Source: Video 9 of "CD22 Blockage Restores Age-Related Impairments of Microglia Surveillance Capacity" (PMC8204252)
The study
The authors use two-photon microscopy to film microglia, the brain's resident immune cells, in acutely prepared brain slices from adult (7-8 months) and aged (13-16 months) male mice. They measure cell shape and process movement, and test what an antibody that blocks the surface protein CD22 does to them.

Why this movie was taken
It is the adult, untreated example in the comparison of adult and aged microglia; no antibody was added. The mice are CX3CR1-GFP reporters, so microglia carry GFP, shown here in white on black. The slices are 300 µm thick and kept alive in flowing oxygenated fluid; cells were filmed in hippocampal area CA1, more than 80 µm below the cut surface, with one chosen cell centred. Each frame is a maximum projection of a stack about 60 µm deep (1 µm steps), in a field about 130 µm wide. Single panel, 8 frames; the printed clock runs from 0 to 21 min. Scale bar 20 µm.

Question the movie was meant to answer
What shape do microglia have in an untreated adult slice, and what, if anything, do their cell bodies and processes do over time?

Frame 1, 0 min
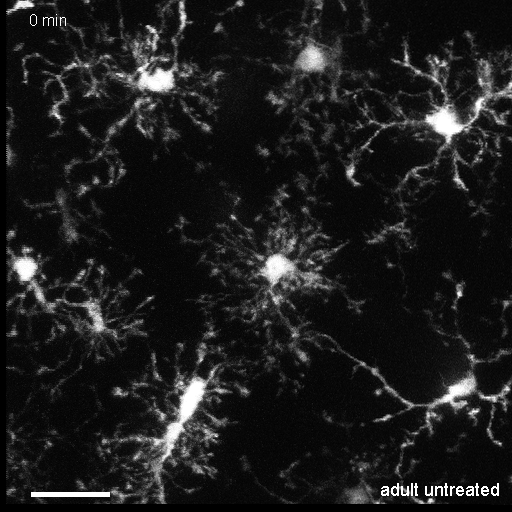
Microglia patrol brain tissue by extending and withdrawing fine, actin-driven processes, usually while the cell body stays put. In other work, surveillance depends on the potassium channel THIK-1, while P2Y12 steers processes toward ATP or ADP released by injury. CD22, a sialic-acid-binding inhibitory receptor, can restrain microglial functions such as phagocytosis. The wider study asks whether ageing and CD22 blockade change shape and motility; this untreated adult slice supplies the baseline.

At time zero these CA1 microglia are ramified: cytosolic GFP fills compact cell bodies, about 7 µm across in the central cell, and arbors that branch repeatedly. None of the clearly resolved cells has the rounded, process-free form of a fully amoeboid cell. They are not uniform, however. The central microglion carries a dense crown of short, fine processes, while its neighbour toward the upper right sends out longer, distinct branches, some with swollen tips that may be exploratory endings. Another below the central cell has an elongated body with a thick trunk. The arbors largely occupy separate territories, although projection through 60 µm can make processes at different depths appear to touch.

Slicing itself injures tissue, so ramified shape alone does not prove an undisturbed state, and one frame cannot show which processes are moving.

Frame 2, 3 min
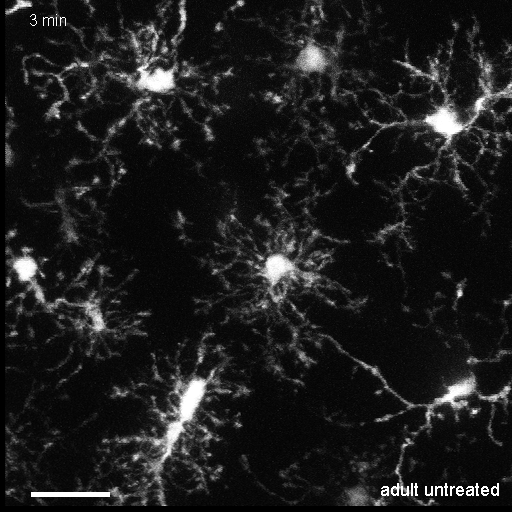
Within three minutes these microglia are already surveying: they rebuild their fine outer processes while their cell bodies and thick primary branches hold position. In the upper-right cell, thin processes above the soma now reach several micrometres further out. The central cell's crown stays about as wide, but its twigs take new paths, so growth and withdrawal probably roughly balance. By contrast, the long branch running from the lower-right cell toward the central one barely changes. A stable scaffold with restless tips would let each cell sample its territory without migrating, probably through local actin assembly and disassembly.

Processes do not converge on any one point, as they would toward a focal ATP source, though diffuse signals from slicing remain possible. A small loop has appeared just below the central soma; it could be an engulfing cup or simply processes overlapping in projection. The lower-right cell's upward branch has faded along its shaft, through thinning or withdrawal, or a shift in depth.

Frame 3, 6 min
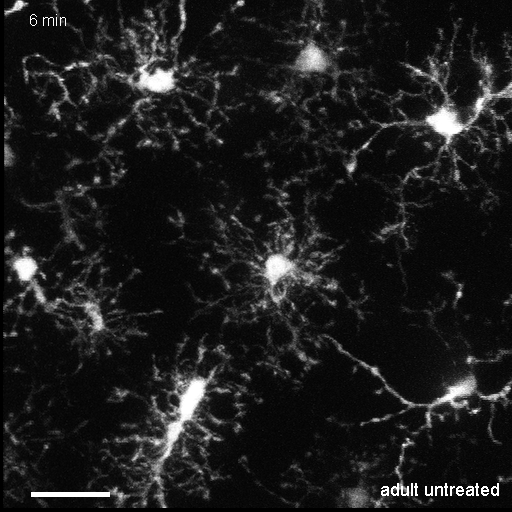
The microglia keep surveying at about the same scale, and extension and withdrawal happen side by side within single arbors, so local control of actin in each process is more likely than a cell-wide switch. The cell left of the central one lengthens a thin process toward the central cell by about 3 µm, roughly 1 µm/min, while neighbouring twigs shorten or change course. The central microglion sends a fine, forked process out from its lower left. On the upper-right cell, the wispy extension beyond a swollen tip is gone, leaving a compact bulb on an unchanged shaft, as if the ending had withdrawn after probing.

Cell bodies and main trunks still hold position, and tips move in varied directions, so no shared target is evident. The loop beneath the central soma persists and is better outlined, about 4 µm across. That weakens the chance-overlap explanation, but without visible cargo or closure, engulfment remains a guess.

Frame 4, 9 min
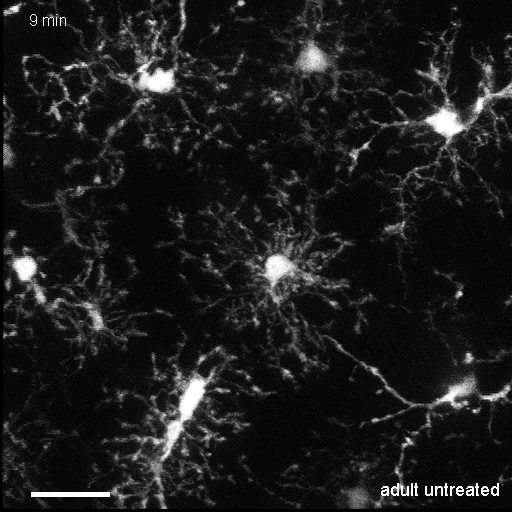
The microglia continue to survey, and the upper-right cell now gives up part of a primary branch: the stout one slanting up from the top of its soma shortens by about 3–4 µm, while the slim, tall process beside it keeps its reach. A stout branch is therefore not always fixed scaffold. On the same cell, the compact bulb noted at 6 min has pulled back about 3 µm along its shaft and opened into a small, spiky fork, so that compacted ending could still probe. Local actin probably collapses and then regrows there.

The thin process of the left-hand cell gains another 2–3 µm toward the central cell, close to its earlier rate. The central cell's lower-left fork fades along both prongs, though the tip of the outer one now lies about 2 µm further out. The elongated cell rearranges its upper processes into an arch and pushes a fine one several micrometres sideways. Cell bodies and the lower-right cell's long branch stay put.

The loop beneath the central soma has lost its clear outline, leaving a short stalk with a frayed, thickened end. Without visible cargo, this favours transient process remodelling over engulfment, though closure or a depth shift is possible.

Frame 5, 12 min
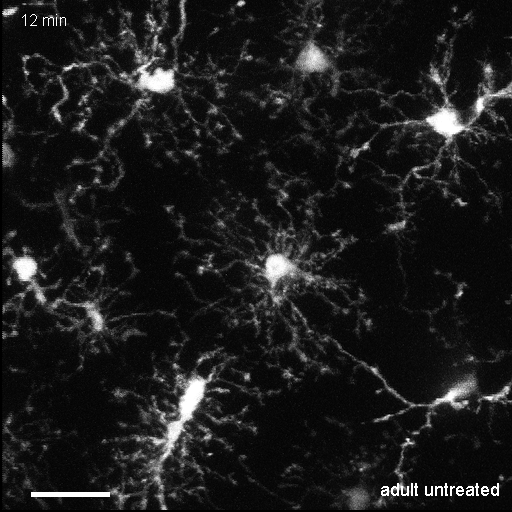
The central microglion now remodels by pruning and extending at once, so its crown samples new ground without much change in overall reach. On its left side, one process has lost a side twig and become a longer, cleaner shaft ending in a knob about 3 µm beyond its earlier cluster. A neighbouring process has gathered its tufts into a bulbous tip. Such endings may mark local actin build-up before renewed probing or withdrawal.

The left-hand cell's process gains only about 1 µm, slower than before. It stops some 3–4 µm short of the central cell's lower-left fork and closer still to the faint tip of a process rising from the elongated cell. Microglia in other work tend to avoid overlapping, but one slowdown cannot show repulsion.

On the upper-right cell, the spiky fork has folded back into a compact ending, and the stout upper branch shortens by another 2 µm or so, leaving a thickened base. That cell is withdrawing on two sides while its tall process persists, so control lies within single branches. The elongated cell's sideways process has shortened or left the imaged depth.

The lower-right cell's stable branch still overlaps the central cell's outer twigs in projection, as it did at the start, so contact cannot be judged. Cell bodies stay put, with no shared target.

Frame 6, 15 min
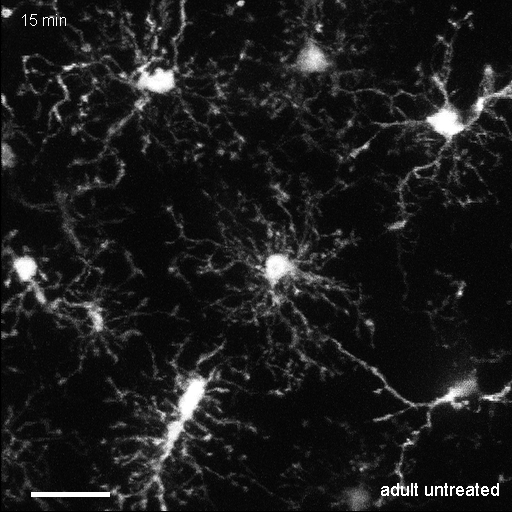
The central microglion now reopens endings that were compact at 12 min, which suggests that such swellings can be pauses between bouts of probing. The bulb on its left side has unfolded into a spread of thin twigs. On its lower right, a bulb-tipped process sends a fine thread about 4 µm past the bulb, toward the lower-right cell's long branch. Just above the unfolded bulb, the cleaner shaft keeps its tip in place but gains a side twig about 4 µm long, near where one was lost by 12 min, so sprouting starts along shafts as well as at tips. The outer prong of the lower-left fork ends about 2 µm further out, and in projection it meets a thin twig from the unfolded bulb, the two outlining an arch.

The left-hand cell's process resumes its advance: it gains a stubby side branch and a fine tip reaching about 3 µm beyond its 12 min position, close to where a prong of the central cell's fork had ended. That prong is now fainter and shorter. Earlier slowing was therefore a pause, and the neighbour's presence did not bar it for good.

The elongated cell straightens an upper process into the space beyond its soma. The lower-right cell's long branch keeps its course. Somata stay put, and growth still shows no common direction.

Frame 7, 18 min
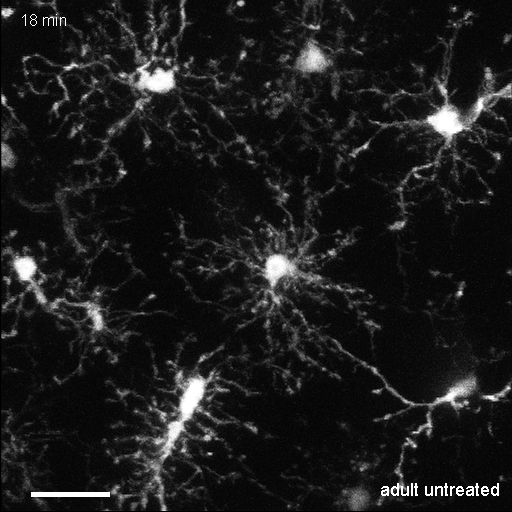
The central microglion now withdraws some of its left-side territory while another process gains definition nearby, so surveillance continues as exchange between branches of one arbor. Its cleaner upper shaft loses the terminal knob and pulls back about 3 µm, and the side twig that sprouted by 15 min fades to a fragment. The bend farther down holds, consistent with a short-lived actin-rich tip on a more stable, perhaps microtubule-supported, shaft. The arch separates again into its two parts: its upper connection fades, while the outer prong of the lower-left fork is now continuous back to its arbor. On the lower right, the fine thread beyond the bulb persists, and the bulb itself stretches in the same direction.

The left-hand cell's process turns from advance to retreat. It loses its side branch and the fine tip, ending about 3 µm back, near its 12 min position, while a twig beside it develops a bulbous tip. A shift in depth could contribute.

The upper-right cell's stout upper branch shortens further and its remaining base brightens, as expected if material is drawn back toward the soma. The same cell develops swollen endings on fine lower processes. Somata and the thickest trunks stay put, with no shared target.

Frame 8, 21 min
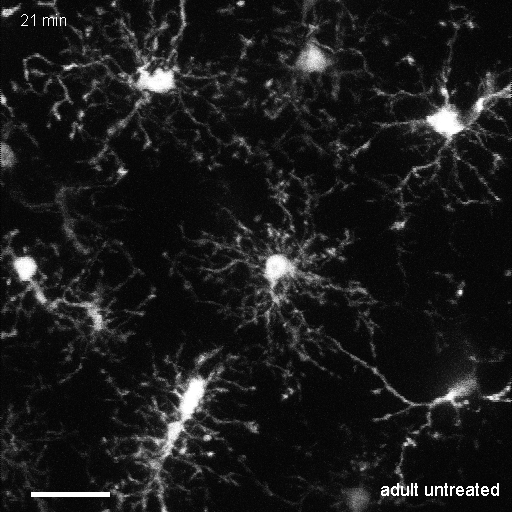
The microglia end the movie still surveying: fine endings turn over while somata and the thickest trunks hold their positions. The left-hand cell's thin process, already retreating at 18 min, loses about 8 µm more, while the bulb-tipped twig beside it remains. Withdrawal after an unproductive probe is the likely explanation, though a shift in depth is possible.

The central microglion keeps its crown but redistributes its twigs. The outer prong of its lower-left fork breaks into faint fragments with a knot along it. On its lower right, the fine thread has thickened while the bulb behind it has dispersed, and its tip now ends roughly 2–3 µm from the lower-right cell's stable branch in projection; contact cannot be judged. One process therefore nears a neighbour's branch just as another cell's probe withdraws, which argues against a single rule at such encounters. The elongated cell opens one swollen tip into a frayed end as another process gains a knob.

Over 21 minutes these adult cells stayed ramified and made local excursions without migrating or converging on a shared target. In the study's separate cytochalasin B recording, blocking actin assembly cut process turnover to less than half, so actin probably drives these excursions too. This baseline suits comparison with aged cells, but cannot itself reveal CD22's role.

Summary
Microglia monitor brain tissue with somata and thick trunks that stay in place and fine processes that constantly probe and withdraw. In this slice, ramified cells rebuilt their outer twigs between every pair of frames (3 min apart), while well-resolved somata moved less than 0.5 µm relative to one another. In each interval roughly 12–15% of the process signal was new and 10–14% was lost, so growth and withdrawal nearly balanced. The left-hand cell sent a thin process toward the central cell at about 1 µm/min until 9 min. It slowed by 12 min, advanced another 3 µm by 15 min, fell back about 3 µm by 18 min and lost about 8 µm more by 21 min. The upper-right cell withdrew a stout upper branch, mostly after 6 min, by roughly 9–10 µm in all, while a slim process beside it had grown and persisted. Its long side process compacted to a bulb at 6 min, forked at 9 min and was compact again at 12 min. The central microglion kept its crown while exchanging twigs; from 12 to 15 min a bulb on its lower right sent out a thread that neared the lower-right cell's branch by 21 min. A loop under its soma, seen at 3–6 min, lost its outline by 9 min without visible cargo. No shared target drew the processes. The lower-right cell's soma dims while the others do not, so some fading around it probably reflects depth drift.

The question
The movie answers this clearly for shape, and partly for movement. At 0 min the well-resolved microglia are ramified, with compact or elongated somata and arbors ranging from dense, short crowns to sparse, long branches; they remain so at 21 min. Somata neither migrate nor round up. The thickest trunks persist, but at least one stout branch withdraws, and fine processes extend, retract and change their endings throughout. Detected process area falls by only about 9% by 18 min, some of which may be dimming or depth drift. Turnover is probably driven by actin: in the study's cytochalasin B recording the same measure falls from about 11% to about 4% per interval. Sampling every 3 min in projection misses fast or depth-directed motion. One slice per condition cannot establish an effect of age or CD22.

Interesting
1. Swollen tips form, and some reopen (upper-right cell, 6–9 min; central cell, 12–15 min), though the upper-right ending stays compact from 12 min. They may be pauses where actin gathers before renewed probing, or a response to purines: in the study's ATP recording, bulbous tips appear across the arbors. I am fairly sure of the shape changes but not of the cause. Imaging an actin reporter at intervals of seconds, with and without a P2Y12 blocker, would test this.

2. The lower-right cell's long branch keeps its course for 21 min, whereas the upper-right cell's stout branch is largely withdrawn, leaving a brighter base. The first could be microtubule-supported or anchored to tissue and the second may have lost that support. The contrast is clear; the mechanism is a guess. Microtubule labelling and local depolymerisation would test it.

3. The left-hand cell's process slows near neighbouring tips, advances once more, then withdraws, while a central-cell process closes to within about 2–3 µm of the lower-right cell's branch in projection. This could be mutual avoidance in the first case only, or ordinary failed and continuing probes. My confidence in avoidance is low, since there are few events and depth is unresolved. Tracking many encounters in three dimensions, against chance approaches, and ablating one neighbour would test it.

